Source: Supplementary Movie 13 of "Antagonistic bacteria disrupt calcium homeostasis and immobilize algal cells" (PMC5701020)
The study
The authors grow microalgae with the bacterium Pseudomonas protegens and study how the bacterium and the compounds it secretes, including the cyclic lipopeptide orfamide A, act on algal cells. The main alga is Chlamydomonas reinhardtii; other flagellate algae are tested for comparison.

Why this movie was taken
It is part of a set of before/after recordings of different flagellate algae given pure orfamide A. Here the alga is Pedinomonas minor (strain SAG 1965-3), a green alga of the class Pedinophyceae; the strain is non-axenic, so other microbes may be present. An 18 µl drop of culture (3 × 10^6 cells per ml) sat on a diagnostic glass slide, and 2 µl of orfamide A in medium was added to reach 35 µM. This is the recording after addition; for this species the methods say movies were taken after 5 min. Single panel, bright-field, no fluorescent marker or stain. 300 frames; frame interval not stated and no clock printed. Scale bar 100 µm.

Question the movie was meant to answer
How do P. minor cells move, if at all, after exposure to orfamide A?

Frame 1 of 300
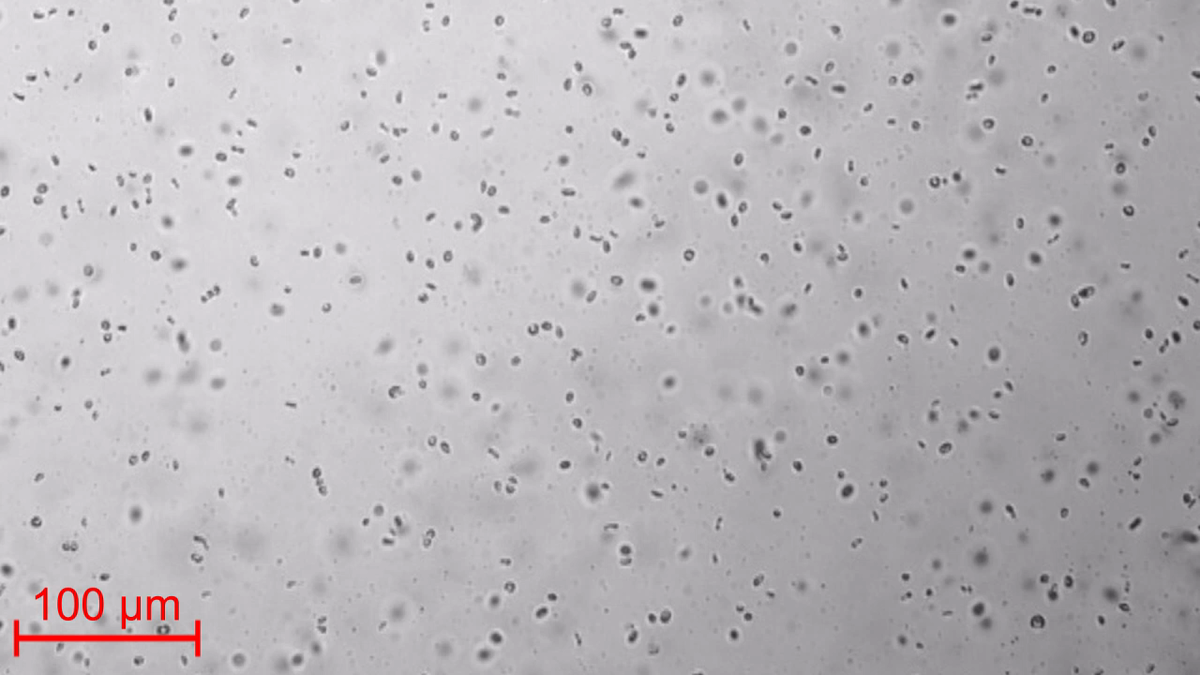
Pedinomonas minor is a tiny green alga that lacks a rigid cell wall and swims with one flagellum, inserted at the side of the cell. Dynein motors bend the microtubule axoneme to drive its beat, and calcium typically tunes that beat in green algal flagella. Orfamide A is an amphiphilic lipopeptide, so it probably acts first at the plasma membrane. In Chlamydomonas it raises cytosolic calcium and triggers flagellar loss and immobilisation. This recording asks whether the uniflagellate Pedinomonas is also stopped, about five minutes into exposure at 35 µM.

At this moment the algae are dispersed through the depth of the drop, many in focus and others blurred above or below. Most remain compact, round to oval bodies only a few micrometres long, and several show a dark crescent around a paler interior, consistent with the cup-shaped chloroplast. Widespread bursting is not apparent, though subtle membrane damage would not show here. Some cells lie in pairs or short chains, which could be division, adhesion or chance contact. The finer specks may be bacteria, since the strain is non-axenic, or debris.

Flagella are not resolved, and one frame cannot distinguish swimming cells from stalled ones. Later positions must separate directed swimming from Brownian jitter and shared drift, and even immobility would not by itself prove deflagellation.

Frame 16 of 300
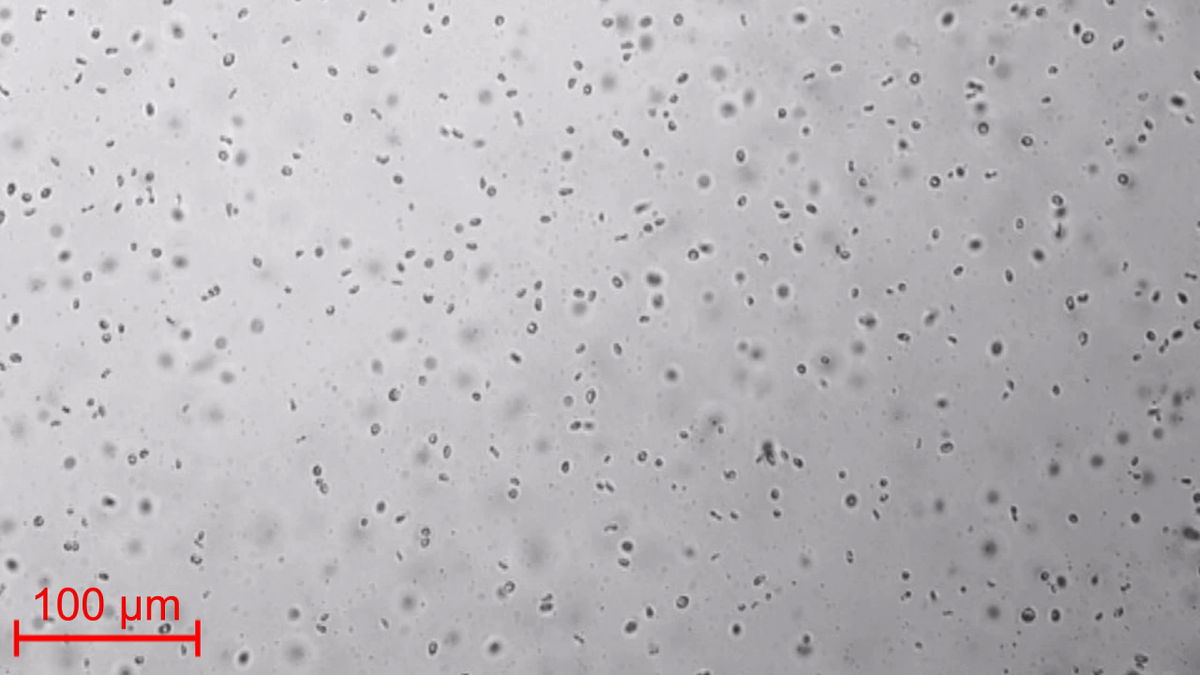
Many Pedinomonas cells still swim minutes after orfamide A was added, so their flagellar motors must still have ATP and be working. About 40 cells can be followed for more than 25 µm in this interval, in every part of the field. The longest runs exceed 110 µm at roughly 8–10 µm per frame, and their directions differ from cell to cell. Near the middle, one alga covers about 50 µm in a steady line, passing neighbours that hold their positions. Brownian jitter would not carry a cell many body lengths one way, and a current would not send neighbours in different directions. Blurred cells at another depth do shift together, but only by about 6–7 µm, which looks like slow drift.

The population is nevertheless mixed: a larger number of sharply focused cells stay within 1–2 µm of their starting places. They may have been stopped by orfamide A, but they may equally have settled on the glass or been resting already. Most cells stay compact, with no burst of lysis. In Chlamydomonas orfamide A removes the flagella within about a minute (PMC10974524); uniform immobilisation of that kind is already ruled out here, probably because the membrane target or calcium response differs.

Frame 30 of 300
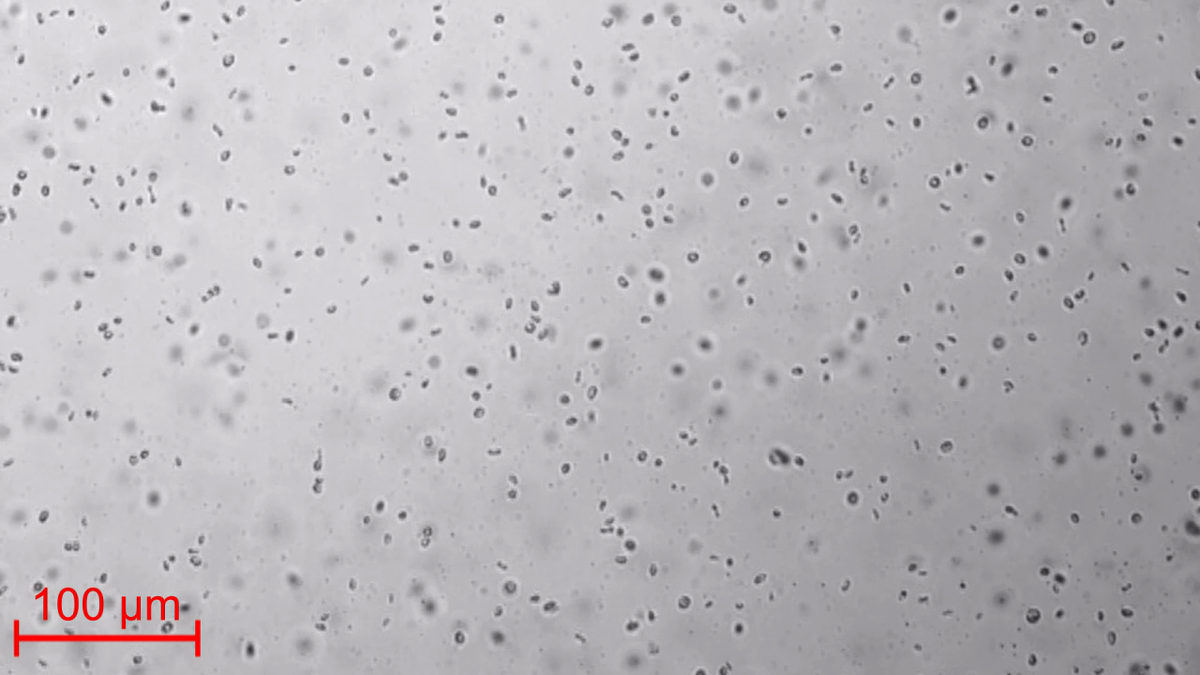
Pedinomonas cells are still swimming all over the field, and this interval shows why a stationary cell here need not be a poisoned one. About 40 runs of more than 25 µm can be followed, the longest about 120 µm at roughly 10 µm per frame. Left of centre, two cells travel together about 40 µm in a fairly direct line, passing a single cell that keeps its place, so flow cannot explain their movement. Elsewhere, other algae join and leave small groups or move through focus, as expected if each flagellum is still beating, though flagella remain unresolved.

Many sharply focused cells, including a short chain, hold position to within about 1 µm and barely turn, while blurred cells at another depth drift by about 6 µm. Free cells that had merely lost propulsion should drift and tumble, so many of the sharp ones are probably resting on or stuck to the glass. Orfamide A could still promote that adhesion.

No widespread swelling or bursting is apparent. Without a known frame interval, slowed swimming cannot be excluded.

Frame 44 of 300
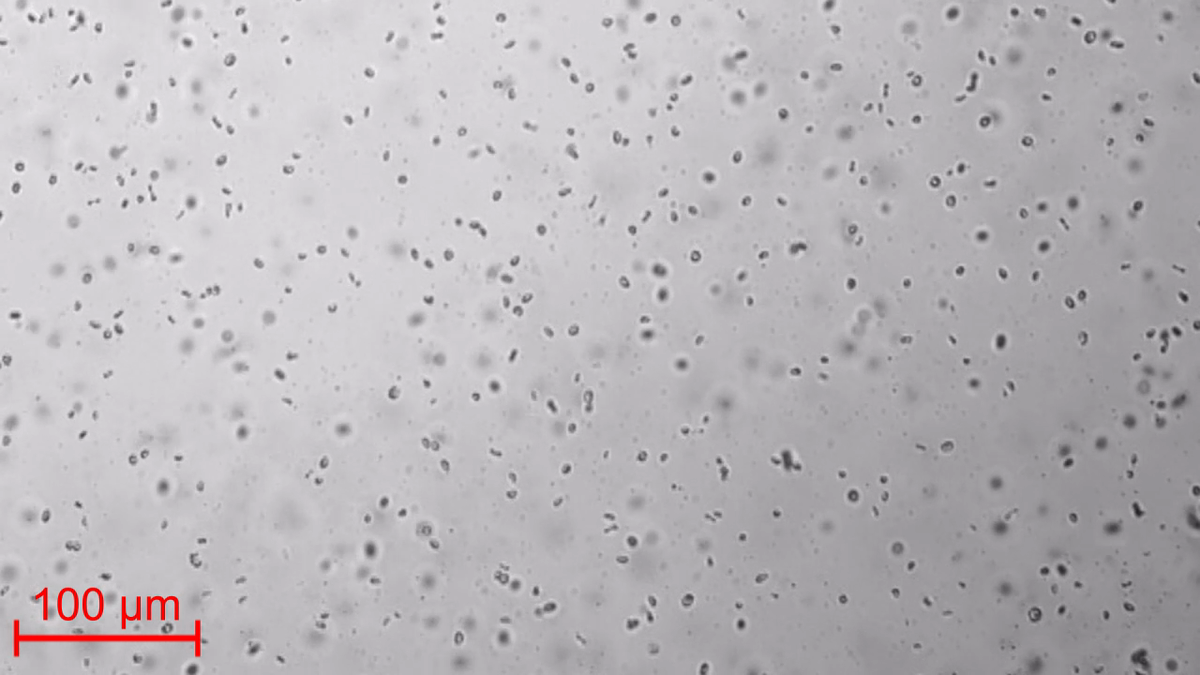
Pedinomonas cells keep swimming with no sign of slowing, and one alga gives the clearest case of sustained thrust so far. It crosses from the middle of the field into the left side on a nearly straight path, covering about 145 µm in these 14 frames at roughly 10 µm per frame. It had already been moving at that pace since about frame 22. Slower swimmers are active at the same time: on the left side, one alga crosses roughly 55 µm, moving in every interval and slipping out of focus near the end, and another covers nearly 30 µm while also blurring. Cells in the same drop therefore swim at very different paces. Dyneins in the fast cell probably still have ample ATP, and its membrane must hold enough ion balance to sustain a beat.

Defocused cells elsewhere shift together by only about 4–5 µm, so a current is unlikely to explain these paths. They also qualify the settling idea: some non-swimmers lie outside the sharply focused layer and may be suspended, resting or disabled. The short chain remains intact and still. Lysis is not apparent, and whether fewer cells swim than before orfamide A remains open.

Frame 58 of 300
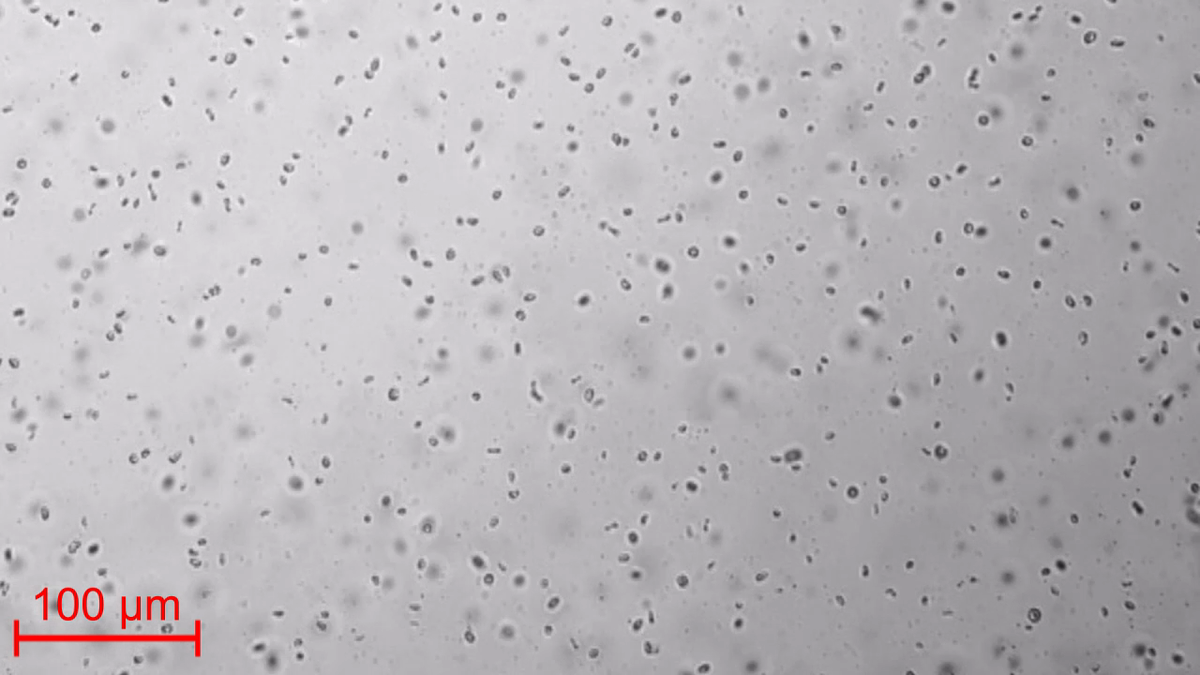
Pedinomonas cells swim and steer freely in the drop. On the left side, the alga that had crossed from the middle keeps going down and outward across another swimmer's path; the two overlap briefly, then separate without sticking or stalling. The smoothest match gives the faster cell about 150 µm in these 14 frames, again roughly 10 µm per frame, and its partner about 55 µm. Since frame 22 the faster cell has travelled close to 400 µm with no loss of pace, so its flagellum is beating steadily in the presence of orfamide A.

A third cell follows a bent path, pausing briefly before continuing in a new direction, so its single flagellum probably still changes beat or orientation. A blurred neighbour and a sharp pair near these paths hold position, which argues against flow.

These large swimmers are defocused, but small, sharply focused cells also make runs in this interval, so swimming is not confined to one depth. Many sharp cells nevertheless stay put, which still fits settling for those. Widespread lysis is absent; comparison with untreated speed remains open.

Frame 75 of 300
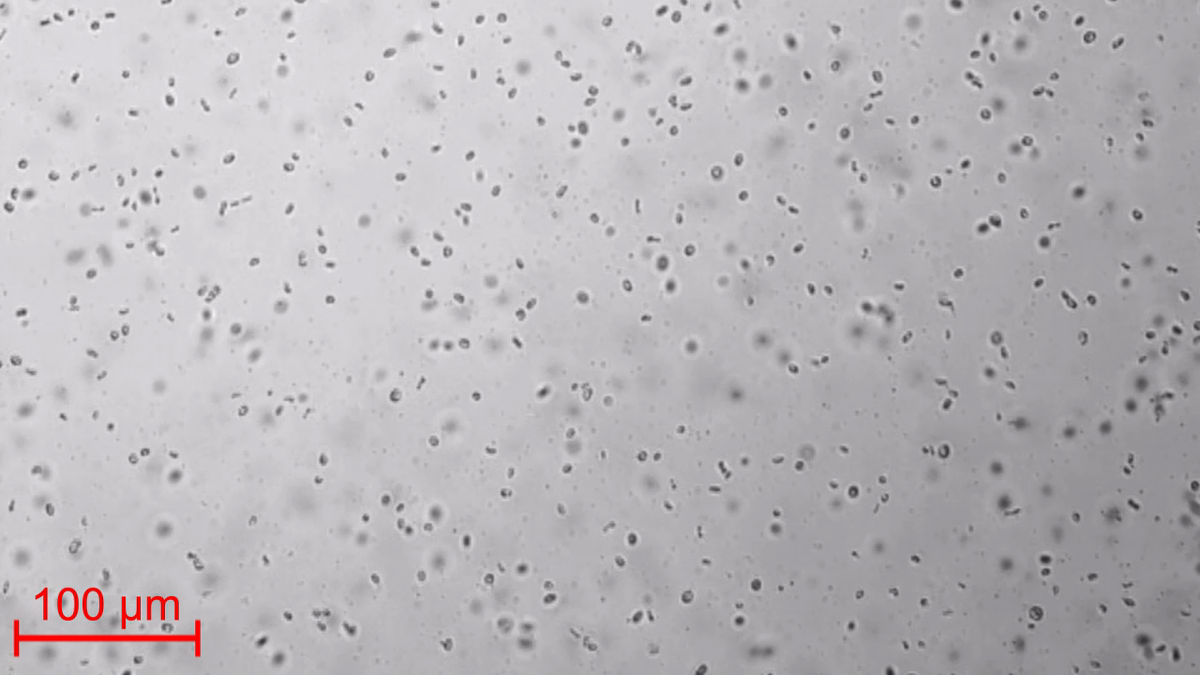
Pedinomonas cells still move under their own power, and some appear to switch between moving and resting. On the left side, one alga that is likely a single cell covers about 30 µm. It advances slowly while coming into focus, moves faster around frames 69 to 72 (about 4–5 µm per frame), then nearly stops beside anchored neighbours that never shift. A change of pace in one cell while others stay put fits a variable flagellar beat, or flagellar contact with the glass, better than drift. Elsewhere several cells swim straight for more than 100 µm at about 8–11 µm per frame, so steady thrust remains common.

Right of centre, a large, dark cell that touches a small, fixed neighbour goes out of focus after frame 67, shifting only about 7 µm, and then stays beside that neighbour as a blurred ring. It has not swum away. It is probably held at one point and tipping out of the focal layer, by its own beat or passively, so this blurring does not show a release.

Many sharp cells remain motionless, and I see no wave of lysis. Whether orfamide A lengthens these pauses needs the pre-addition recording.

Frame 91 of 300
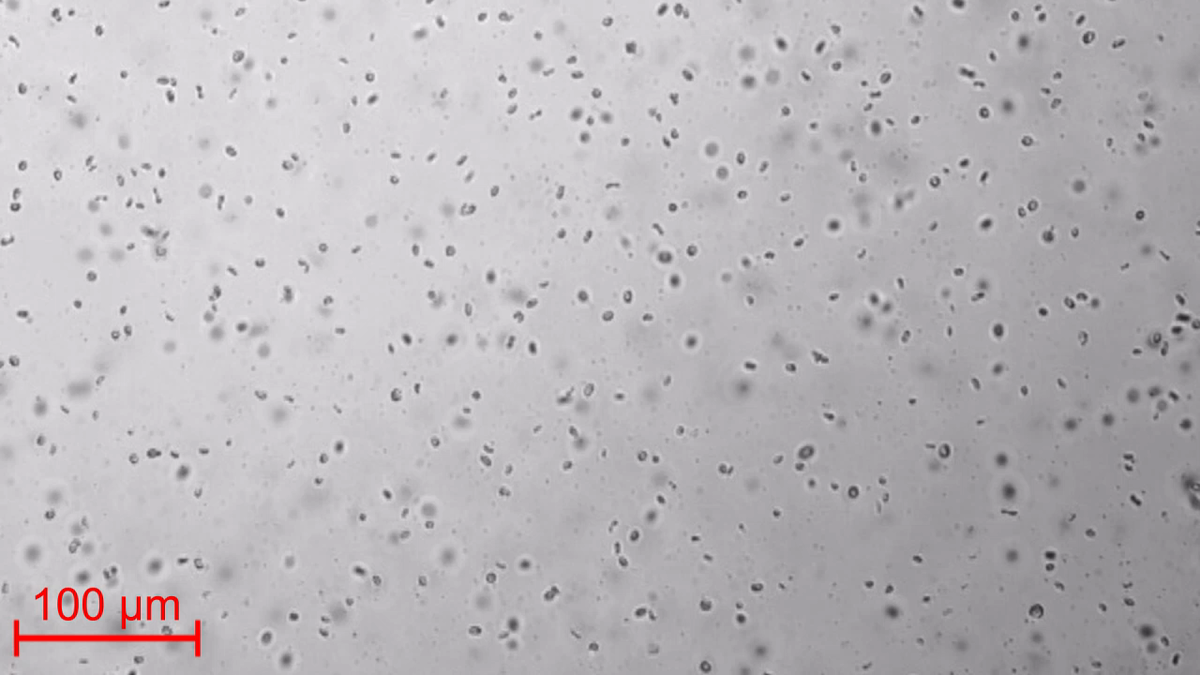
Pedinomonas cells are still actively swimming, and one appears to start from rest. On the left side, a blurred cell stays almost in place until about frame 83, then travels roughly 20 µm by frame 91. Other defocused cells drift together only about 5–7 µm, roughly at right angles to its path, so flow does not explain the departure. It probably resumed or redirected its flagellar beat, so a pause under orfamide A need not mean that the flagellum is lost. Faster cells cross the field beside anchored neighbours, the longest followed for about 150 µm at 11 µm per frame.

Right of centre, the large cell that had blurred beside its small partner sharpens again in the same place, with less than 1 µm of sideways movement. Returning to the same spot fits a body held at one point that tips in and out of focus; a free cell sinking into the layer should not come back to the same neighbour. Whether its flagellum drives the tipping cannot be seen. Most non-swimmers remain compact, with no widespread lysis.

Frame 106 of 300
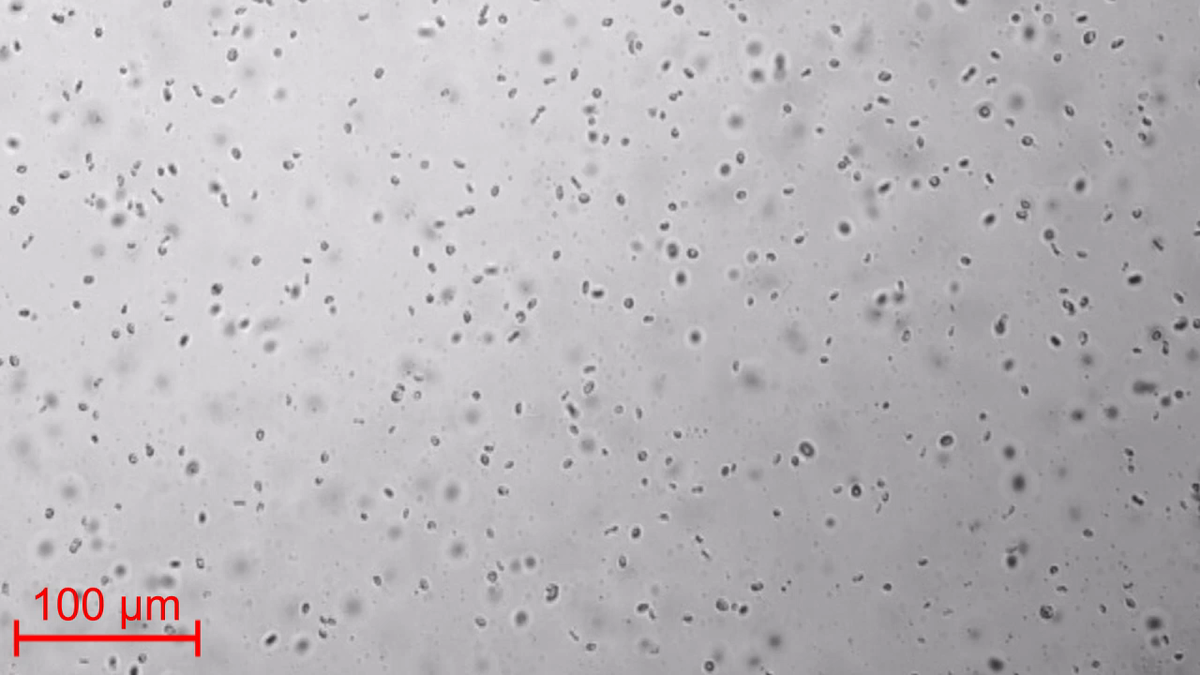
The non-swimming Pedinomonas now look like at least two groups. On the right side, several defocused cells shift about 5–6 µm in the same direction while keeping their spacing, whereas most sharp cells between them hold position. The drifting cells are free in the liquid but not propelling themselves, so settling on the glass cannot explain all non-swimmers. They may be resting, or orfamide A may have stopped their flagella; the pre-addition recording is needed to tell.

Swimming continues alongside this. On the left side, a blurred alga leaves the side of a fixed neighbour and, on the likeliest match, covers roughly 20 µm in two frames. That is about the pace of the fastest earlier swimmer and over twenty times the drift, so it needs a beating flagellum. Nearby, single cells appear and vanish around an anchored larger cell that never shifts. Cells remain compact, with no wave of lysis or stopping.

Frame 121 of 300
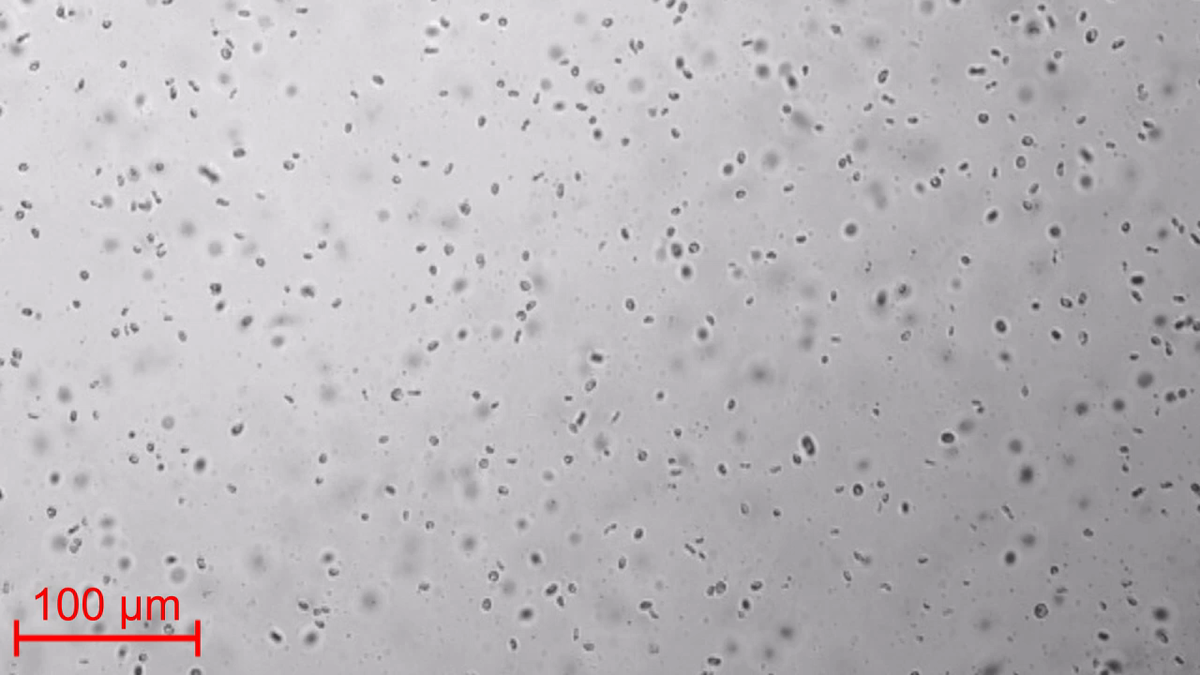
Individual Pedinomonas cells keep a steady flagellar drive, and one sharply focused cell is slowly mobile rather than stuck. On the left side, a dark alga follows a gently bending path of about 45 µm, roughly 3 µm per frame, and blurs near the end as it probably leaves the focal layer. An anchored neighbour stays put, and a larger cell close to the path drifts only about 4 µm, mostly sideways to it, so a current cannot explain the run.

Nearby, a sharp cell with a pale interior barely moves until about frame 111, changes its outline as if turning, and then shifts about 12 µm by frame 121. A weak or intermittent beat, or a flagellum dragging against the glass, could produce this slow movement. Sharp focus therefore does not by itself identify a permanently attached or disabled cell.

On the right side, defocused cells continue their shared slow drift. Most cells remain compact, with no widespread lysis or collective stopping.

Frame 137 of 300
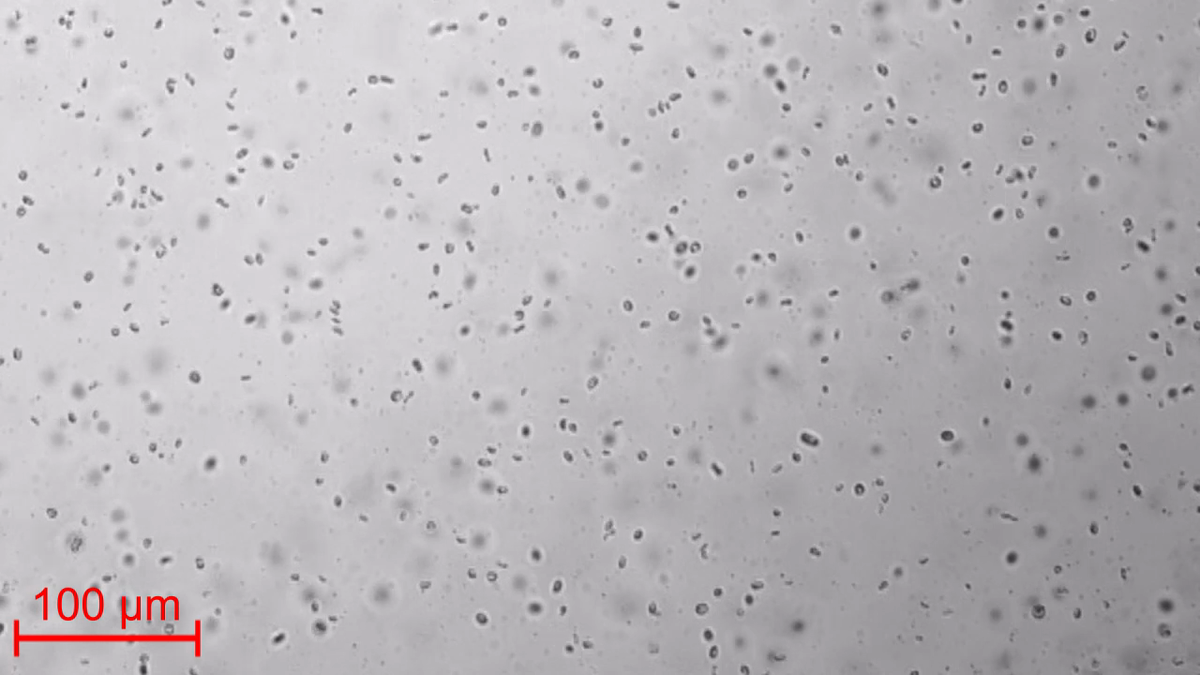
Pedinomonas cells are still regulating their swimming pace, and one on the left side clearly speeds up. This dark cell creeps about 5 µm by frame 126, then gathers pace and covers roughly 30 µm after frame 129, reaching perhaps 6 µm per frame. Nearby, a second alga keeps a steady run of about 2.5 µm per frame past two cells that never shift. Defocused neighbours drift together by only 6–8 µm, and both swimmers have a component against that drift, so the liquid is not carrying them. Faster beating, or a flagellum freed from contact with the glass, could explain the acceleration. Either way, slow movement under orfamide A is not necessarily a cell running down.

Near the lower-left edge, a still cell seems to gain a granular halo, but a blurred cell has probably drifted across it; this should not be read as swelling or lysis. The still and drifting non-swimmers persist, with no collective stop.

